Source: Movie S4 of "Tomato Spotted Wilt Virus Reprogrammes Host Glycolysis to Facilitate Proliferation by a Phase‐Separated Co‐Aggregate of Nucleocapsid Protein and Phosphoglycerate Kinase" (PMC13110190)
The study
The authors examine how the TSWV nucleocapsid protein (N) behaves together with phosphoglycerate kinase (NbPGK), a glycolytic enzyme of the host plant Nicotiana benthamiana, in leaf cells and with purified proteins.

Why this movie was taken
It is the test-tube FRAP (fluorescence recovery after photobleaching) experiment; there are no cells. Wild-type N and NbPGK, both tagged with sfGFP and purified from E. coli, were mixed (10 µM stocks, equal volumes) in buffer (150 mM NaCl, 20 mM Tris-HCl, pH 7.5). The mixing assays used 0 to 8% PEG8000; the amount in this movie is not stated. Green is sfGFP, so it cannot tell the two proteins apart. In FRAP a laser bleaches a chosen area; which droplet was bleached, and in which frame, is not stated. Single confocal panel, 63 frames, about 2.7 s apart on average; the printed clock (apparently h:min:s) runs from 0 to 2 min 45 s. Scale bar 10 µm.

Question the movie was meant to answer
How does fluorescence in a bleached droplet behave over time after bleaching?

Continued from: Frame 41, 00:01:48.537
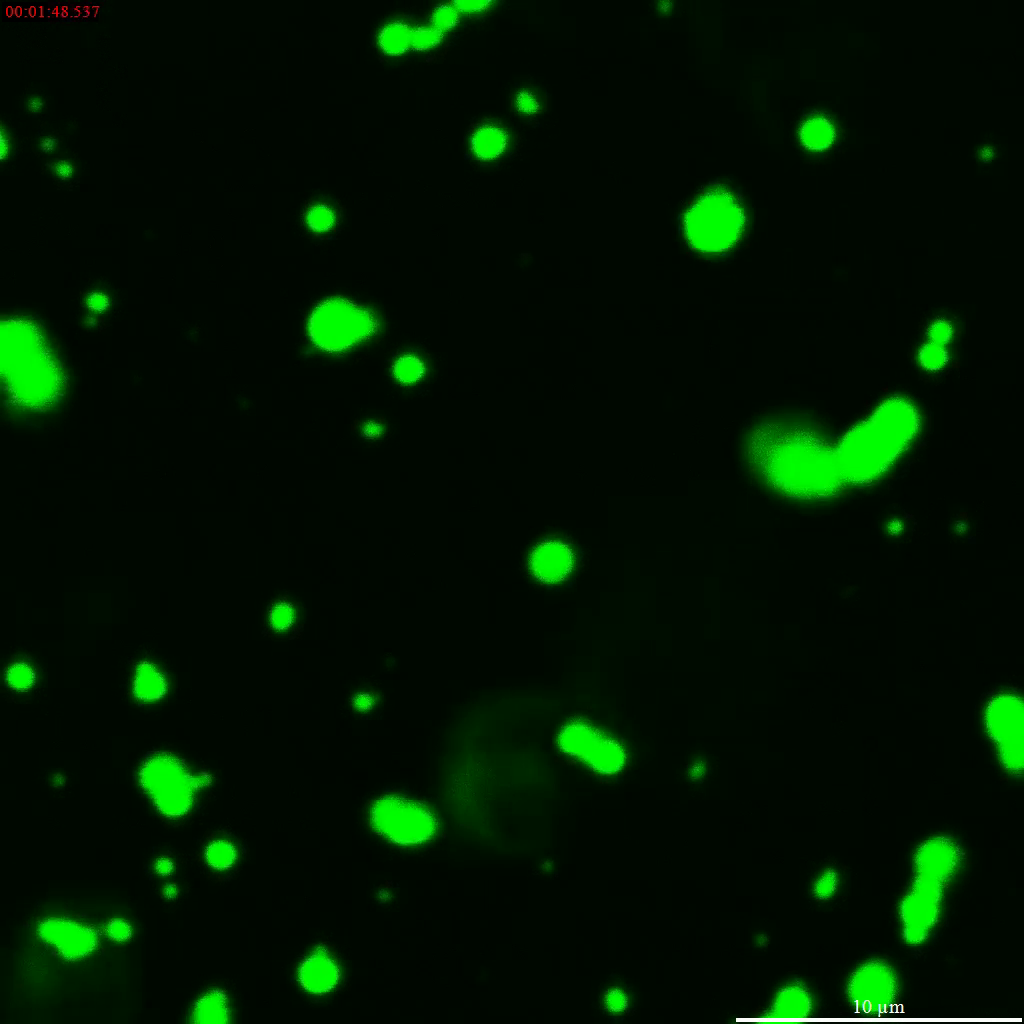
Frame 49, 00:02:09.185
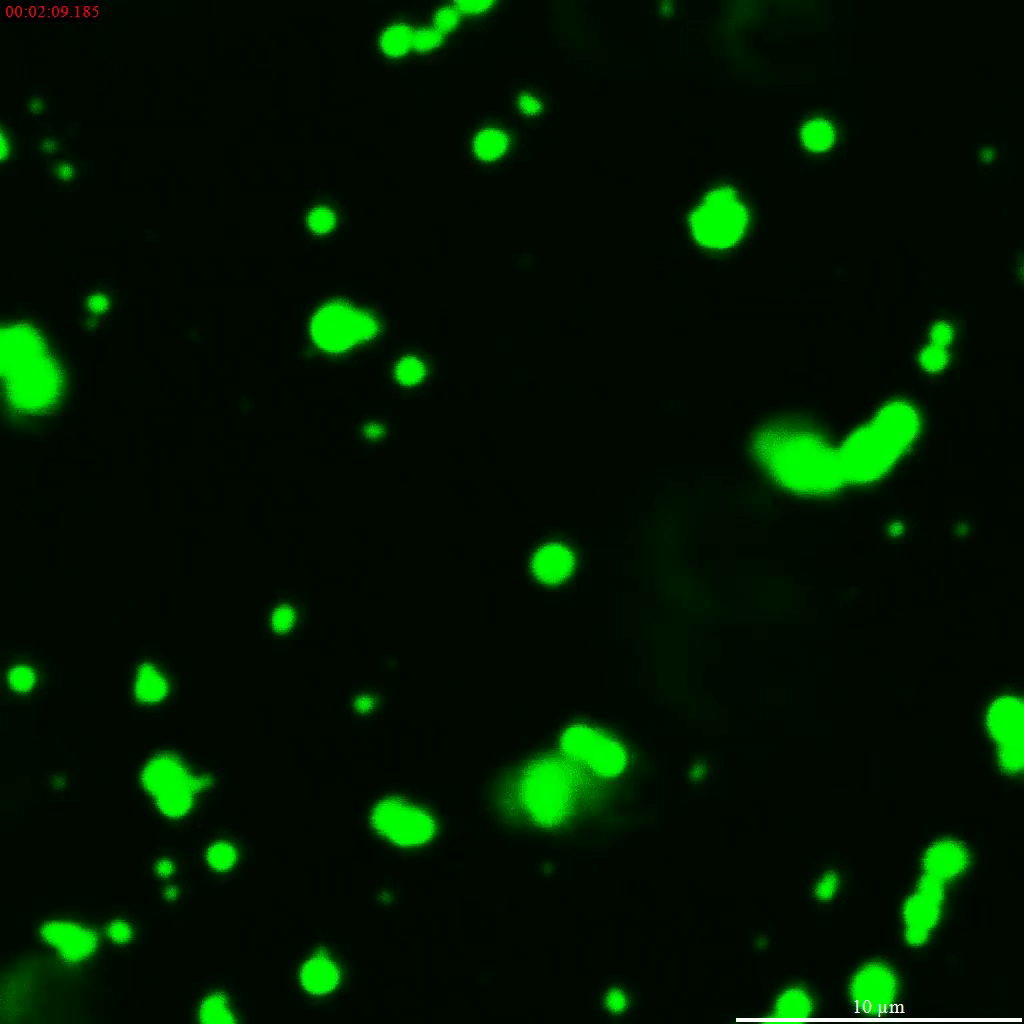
Another tagged condensate is coming into the focal plane beside the short two-lobed body below the central droplet, probably by sinking from the suspension as others appear to have done. Its dim halo, about 5 µm wide at 109 s, contracts slowly at first and then quickly brightens after about 121 s into an irregular core roughly 2 µm wide, still hazy on both sides. This is refocusing, not recovery or new condensation. It overlaps the two-lobed body, whose outline is unchanged, so contact is possible but fusion is not shown. Fainter halos elsewhere suggest more condensates are still out of focus.

The body that arrived at upper right makes a last small turn by 111 s and has hardly moved since, consistent with having settled. The lobe on its upper edge sharpened with that turn. It moved with the body and lies more than a micrometre from the speck the body covered, so it is probably part of the condensate: a partner droplet that stuck without being absorbed.

The peanut-shaped pair's neighbour also holds its position and notch for another 20 s, which strengthens adhesion without rapid coalescence. The bleached central droplet remains uniform.

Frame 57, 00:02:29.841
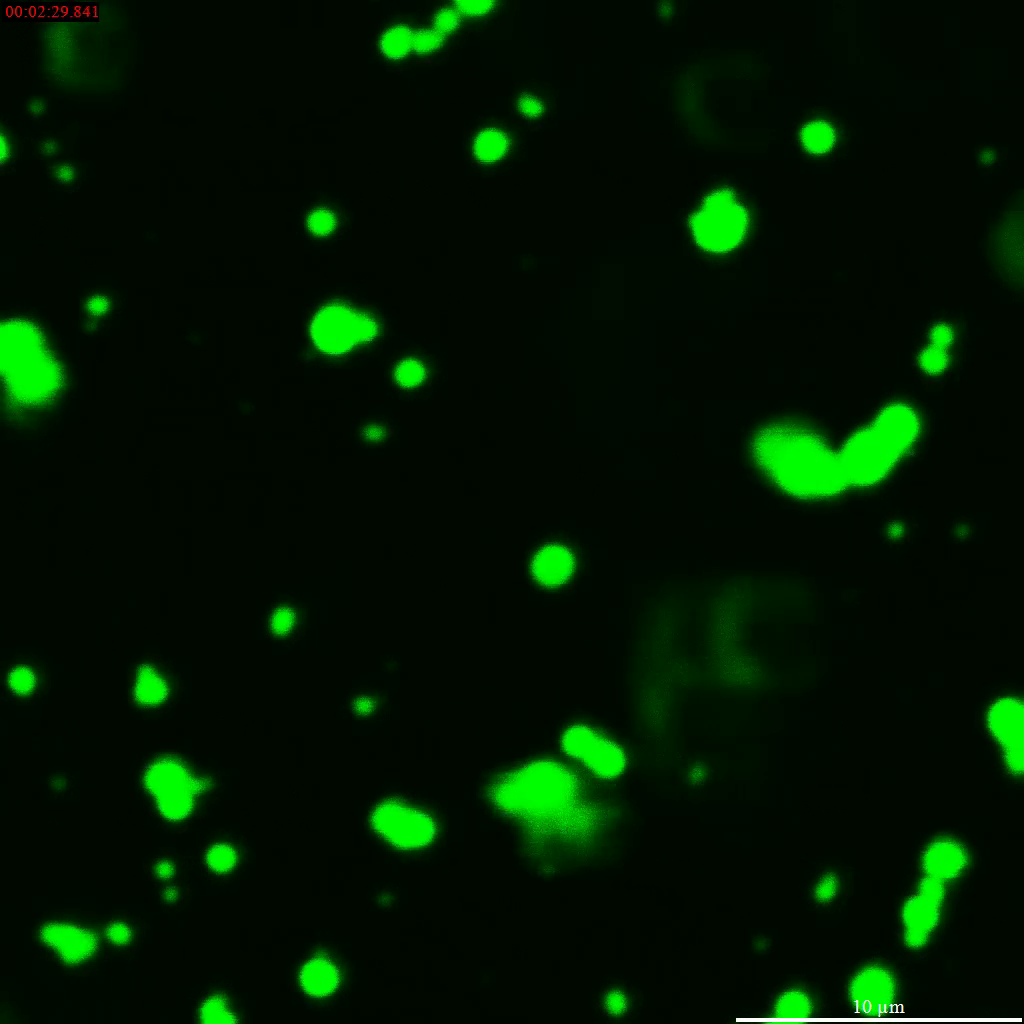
The newly arrived condensate is still tumbling freely and has not merged with the two-lobed body. Its sharp part elongates, slides about 1.5 µm away by 139–142 s, then swings back by 150 s with a second, blurrier lobe trailing below. A narrow dark gap now separates it from the two-lobed body, whose outline never changed, so their earlier overlap was projection or brief contact. The 2 µm core I described was therefore only the in-focus slice of a lobed cluster at least 4 µm across. Its shape changes within seconds are better explained by rotation through the focal plane than by flow of the protein phase.

To the right of the central droplet, overlapping faint arcs contract and brighten, probably another multi-lobed cluster approaching focus. New halos appear elsewhere while the lower-left one fades, so suspended condensates move both toward and away from this plane.

The peanut-shaped pair and its neighbour keep their notch, and the bleached droplet stays uniform: molecules mix inside bodies that rarely, if ever, coalesce here.

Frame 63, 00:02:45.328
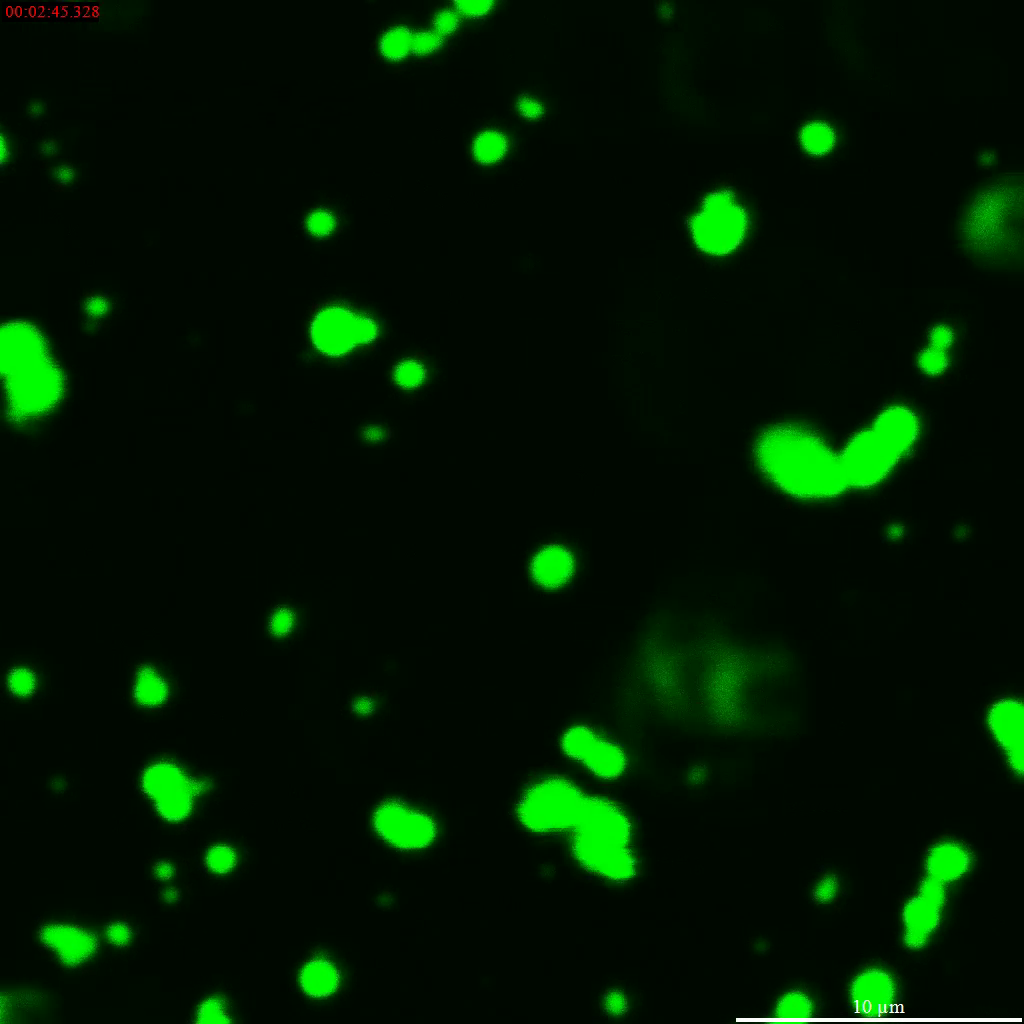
The newly arrived condensate turns fully into the focal plane and proves to be a bent chain of at least three lobes, about 5 µm long. Its trailing lobe sharpens by about 155 s, and its outline is still changing within single 2.6 s steps at the end. Rotation remains the likeliest cause, though loosely jointed lobes could also flex. A gap still separates it from the two-lobed body, so they have not fused. Such chains probably form when droplets collide and stick in suspension but coalesce very slowly.

The cluster right of the central droplet contracts and shifts about 1.5 µm, but its brightness fluctuates and it never reaches focus.

The bleached central droplet ends evenly bright but short of its starting level, about two and a half minutes after bleaching. Its signal is at most about 70% of the original; the faint glow around it, which was never saturated, stands at only about 30%. This answers the movie's question in outline: most visible tagged protein mixes within tens of seconds, recovery is partial, and joined shapes persist for minutes. A plateau so far below the start suggests that protein trapped with bleached tags exchanges slowly with the dilute phase. The shared sfGFP tag leaves unclear whether N, NbPGK or both moved.

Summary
Purified TSWV N and NbPGK, both carrying sfGFP, begin the movie already condensed into protein-rich droplets and lobed chains, held together by protein contacts without cells and possibly helped by PEG. Between about 5 and 13 s, the central droplet loses most of its signal to bleaching, keeping a brighter upper crescent. Tagged protein then spreads downward: a clear gradient remains at 26 s, a shallow one at 34 s and little at 52 s, and the droplet looks even from 67 s to the end at 165 s. Its overall signal also climbs, then levels off by about 98 s. Molecules therefore move inside the condensate, but slowly, probably by repeatedly releasing and rebinding neighbours. Whole condensates meanwhile drift, tumble and settle: the lower-left one stops moving by about 62 s, the upper-left one by 72 s, and a neighbour reaches the side of the peanut-shaped pair by about 98 s and stays with its notch intact. A round body with its own small lobe settles at about 101–111 s, and a bent chain comes into focus between 121 and 165 s. No fusion into a single rounded body was clearly seen.

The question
Fluorescence returns to the dark part of the bleached droplet over tens of seconds, with a half-time of roughly 20 s, and then holds. Recovery is partial. Compared with unbleached neighbours, the droplet's displayed signal goes from about 36% of its starting value at 13 s to 62% at 67 s and 67–69% from 98 s. These are upper limits, because the droplet was saturated before bleaching; the unsaturated glow around it rises only from about 13% to 30%. The direction of refilling supports internal mixing. The net gain, with no dimming of the cap's outer edge, shows that sharing within the imaged slice is not the whole story: protein from above or below the plane, entry from the dilute phase, or reversible darkening of sfGFP must add to it. One droplet cannot give a reliable mobile fraction, and the shared tag hides which protein moved.

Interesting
1. The bleached droplet is even throughout from 67 s yet stays well below its starting signal, and its bright outline measures about 1.8 µm before bleaching but regrows only to about 1.6 µm. Bleached protein probably stayed inside, implying slow exchange with the dilute phase over two minutes. I am fairly confident of the partial recovery, less so of its size or cause. Unsaturated FRAP of whole droplets versus half droplets would test this; in other condensates a dip in the unbleached half separates internal mixing from outside exchange (PMC9758202).

2. Molecules mix within a minute, yet two-lobed bodies keep their shape for 165 s. Surface tension may be very low, or a long-lived protein network may resist flow; in simulations, long-lived contacts can arrest droplet fusion (PMC11788481). I am confident of the contrast but not its cause, since the lobed bodies were not bleached. Bleaching one lobe, pushing droplets together with optical tweezers and labelling N and NbPGK differently would help.

3. A small lobe on a round droplet near the bottom fades from about 110 s but is still attached at 165 s. Stationary specks also dim by about 30% over that time, so focus drift explains at least part of it. The lobe fades somewhat more than they do, so slow absorption, a rare fusion, is not excluded. Longer z-stacks would decide.

